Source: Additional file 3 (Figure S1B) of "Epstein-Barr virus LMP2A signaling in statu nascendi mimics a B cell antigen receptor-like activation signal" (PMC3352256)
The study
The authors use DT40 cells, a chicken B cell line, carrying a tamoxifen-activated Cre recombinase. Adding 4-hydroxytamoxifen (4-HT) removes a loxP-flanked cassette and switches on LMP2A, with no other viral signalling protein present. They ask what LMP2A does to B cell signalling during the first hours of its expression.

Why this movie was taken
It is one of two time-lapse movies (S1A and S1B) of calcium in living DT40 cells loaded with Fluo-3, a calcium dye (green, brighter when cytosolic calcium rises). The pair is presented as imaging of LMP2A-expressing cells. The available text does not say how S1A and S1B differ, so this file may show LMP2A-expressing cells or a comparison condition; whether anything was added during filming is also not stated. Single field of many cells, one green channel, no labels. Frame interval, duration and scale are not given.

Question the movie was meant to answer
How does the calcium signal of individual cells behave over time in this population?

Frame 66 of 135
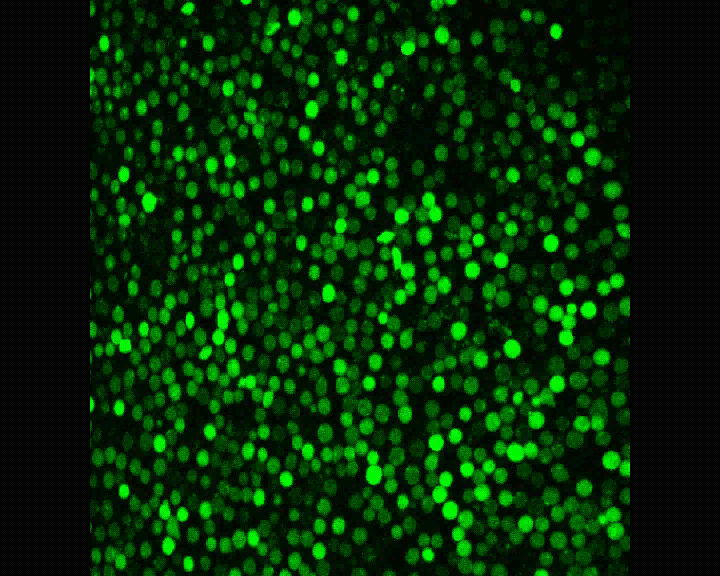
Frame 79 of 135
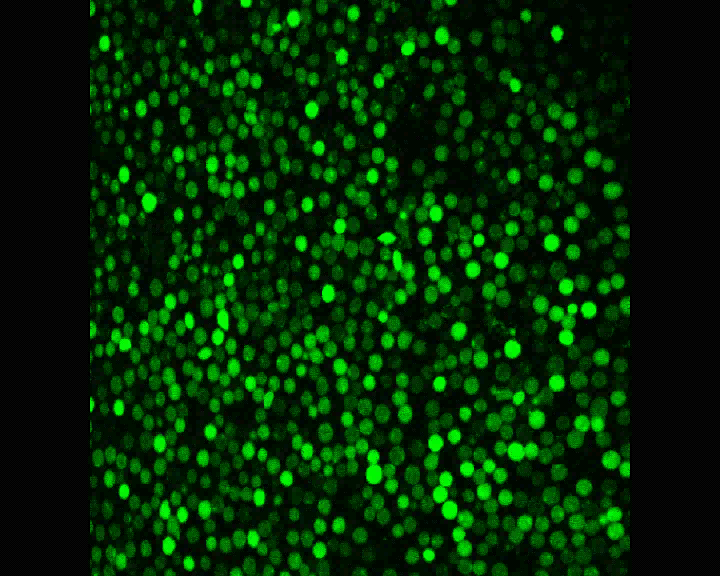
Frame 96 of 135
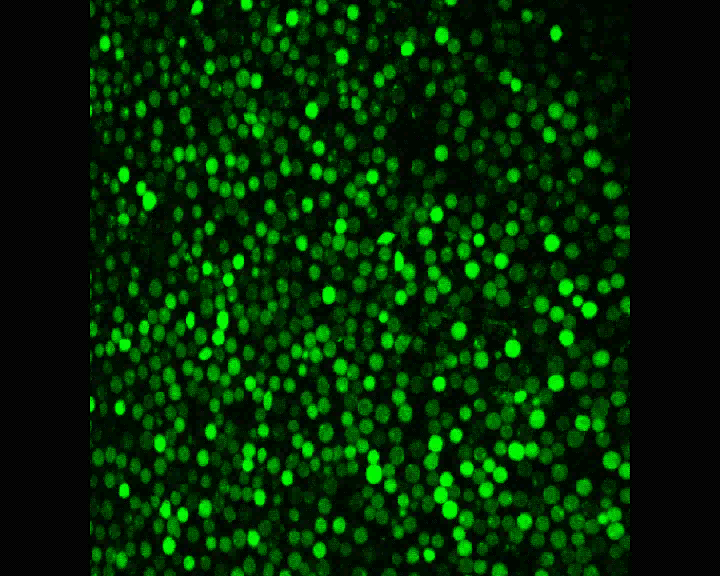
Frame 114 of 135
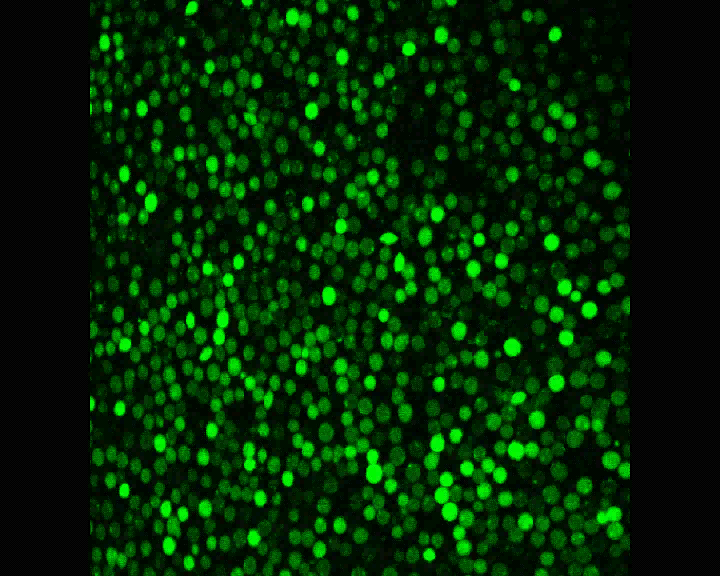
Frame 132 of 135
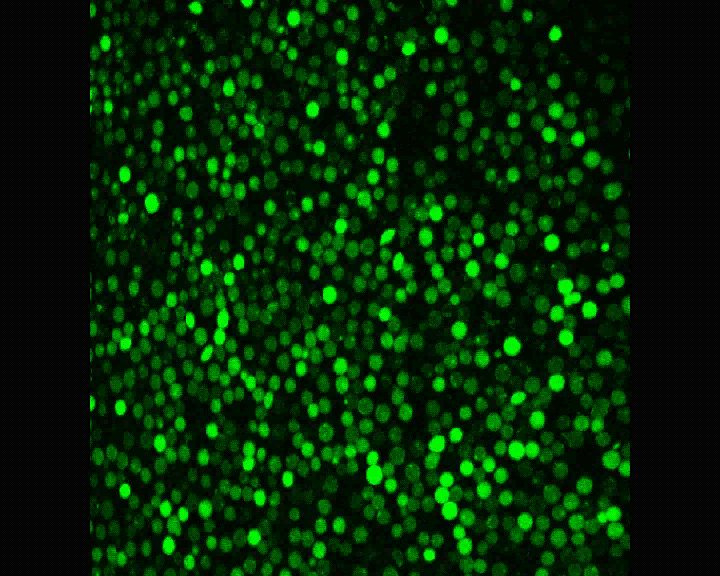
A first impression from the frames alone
One cell switches from silence to a grouped pulse pattern that lasts to the end. Frames, as logged in the notes: this cell is steady to frame 58, then peaks at 60, 64-66, 76-78, 81, 85-88, 99, 108, 111, 121, 126 and 132. The spacing looks two-layered: short gaps of about 3-6 frames inside groups, and longer gaps of about 9-14 between them. Established: IP3-driven release with store refilling gives spikes after a refractory time. Inference: a fast release/refill cycle may be gated by a slower process, such as fluctuating Syk/PLCγ2 activity, PKC feedback or store depletion. The late, abrupt onset could mark one cell crossing a signalling threshold, as expected if LMP2A accumulates at different rates between cells, but the condition is unknown. The earlier description as 'irregular spiking' may hide this structure.

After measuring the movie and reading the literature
One cell starts pulsing; grouped rhythm not shown
One B cell making the viral protein LMP2A does go from 13 quiet minutes to strong repeated calcium pulses, but its pulse spacing cannot be told from random, and one image every 20 seconds is too slow to test for a grouped rhythm.

Two tests went against the reader's claim or could not decide it, so they come first. The grouped rhythm is not shown: in this one cell, random spacing after a recovery time splits as well in 65% of simulations, and nine intervals give only 17% power. Faster imaging, inhibitors and an LMP2A reporter would be needed for the cause; none exists here.

The event itself is real. One cell at about x 227, y 89 jumps from 103 to 235 grey levels after 13 quiet minutes and pulses to the end. It barely moves, and 13 neighbours do not step with it. It was not steady before: it lost 29% of its signal while quiet cells lost 2-5%, as if settling from earlier activity.

The timing is now known. Every third frame is a copy, leaving 90 images at 20 s each. The supplement identifies this film as 14 h induced cells and the other as untreated. Repeat pulsing is seen in 74 of 437 cells here and 4 of 360 in the control, one field each, with a dimmer control.

Is the switch special? A first peak this late has p = 0.0005 for random placement, but the cell was chosen afterwards among 74 pulsers. For longest silence it ranks fourth, and 7 of 74 exceed chance at 5%, where 3.7 are expected. That is weak.

Is there a two-layer rhythm in the population? BIC over 566 intervals from 61 cells prefers one random process to two components; AIC is undecided. The test would find a rhythm shared by all cells (15 of 15 simulations), but only 6 of 15 if cells differ by 30%. The ordered-interval test had no power. Undersampling also blurs the picture: the paper's Fura-2 spikes come about every 40 s, and sampling those every 20 s yields false long gaps.

Crossing an LMP2A threshold is disfavoured, not excluded. Bulk LMP2A is near plateau by about 8 h, filming began after 14 h, and with bleaching corrected 8 of 72 pulsers start late and 8 stop early, with a flat peak rate. Activity comes and goes rather than accumulating.

The paper reports the spikes, and its BCR-stimulated trace shows a similar quiet phase then irregular spikes. Random spiking, with bursts possible without a slow gate, is known from other cells, and genuine layered bursting from Jurkat cells. What is left is a small count of intermittent pulsers in one field: ordinary, and cause untested.

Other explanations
1. Slow gate over a fast release cycle (Syk/PLC-gamma2, PKC, IP3 breakdown, store refilling). No evidence in 1 cell or 566 pooled intervals, but excluded only for periods shared by all cells. About 15%. Needed: faster imaging and inhibitors; neither can be run.

2. Undersampling. Fig 3B spikes come about every 40 s (read by eye), the film samples every 20 s. Simulated 38-42 s rhythms then show apparent CV 0.5-0.9 and 9-16% of gaps of 120 s or more. Probable contributor to the gap pattern (about 50%, can coexist with the others); cannot make 13 quiet minutes.

3. One-way crossing of an LMP2A threshold. About 8%. Against: filming starts after 14 h; bulk LMP2A is already near its plateau by about 8 h on the blot (Fig 1B); after bleaching correction starters and stoppers are equal, 8 and 8 of 72, and peaks per tenth of the film are flat, 140 to 137. For: none direct; blots do not show single cells, and no reporter was imaged.

4. Artefact (focus, light, neighbour, codec). Under 3%.

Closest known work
Nearest: PMC3352256 (source, opened): same cells, same LMP2A-induced spikes; left as new is only a count of late starters and stoppers over 30 min.
PMC2917103 (opened, passages): spike trains are random after a recovery time, SD rises with mean, and bursting can occur in a stochastic model without slow feedback. Differs: astrocytes and simulation.
PMC10641176 (opened, passages): Jurkat T cells, multiple oscillators; bursts of fast spikes on a plateau between quiet periods when store-operated entry is reduced. Nearest real two-layer pattern; differs in cells and stimulus.
PMC12373179 (opened, passages): stochastic IP3 spiking with refractory period, HEK293.
PMC12341962 (opened, passages): HEK cells lacking STIM1/2 change spike shape within one trace.
PMC3784497 (opened, passages): oscillating, sustained and single responses side by side in T cells.
Searches found no paper on LMP2A with minute-scale switching.

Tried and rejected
Withdrawn from my first version: (a) '25 stoppers against 6 starters' used uncorrected traces and cells with 3 peaks; with bleaching correction (to 0.88) and at least 5 peaks it is 8 and 8. (b) 'Pooled intervals refute two layers, power 96-100%': that power was for another statistic and identical cells; with 30% differences between cells the mixture test detects 6 of 15. (c) Ordered-interval test as support: 2% power. (d) 44 of 97 cells with a silent stretch of 6.7 min: threshold-based, and no comparison with chance; replaced by 7 of 74.
Threshold check of the silence test: 9 of 98 cells at lower prominence, 2 of 31 at higher, so the small excess is not robust.
Automatic late-starter counts of 14 and 11 included saturated or edge objects.
Duplicates removed; keyframe refresh every 24 frames does not coincide with onset. Control cells are dimmer, bleach more (to 0.67) and drift more, which could lower their peak counts somewhat.

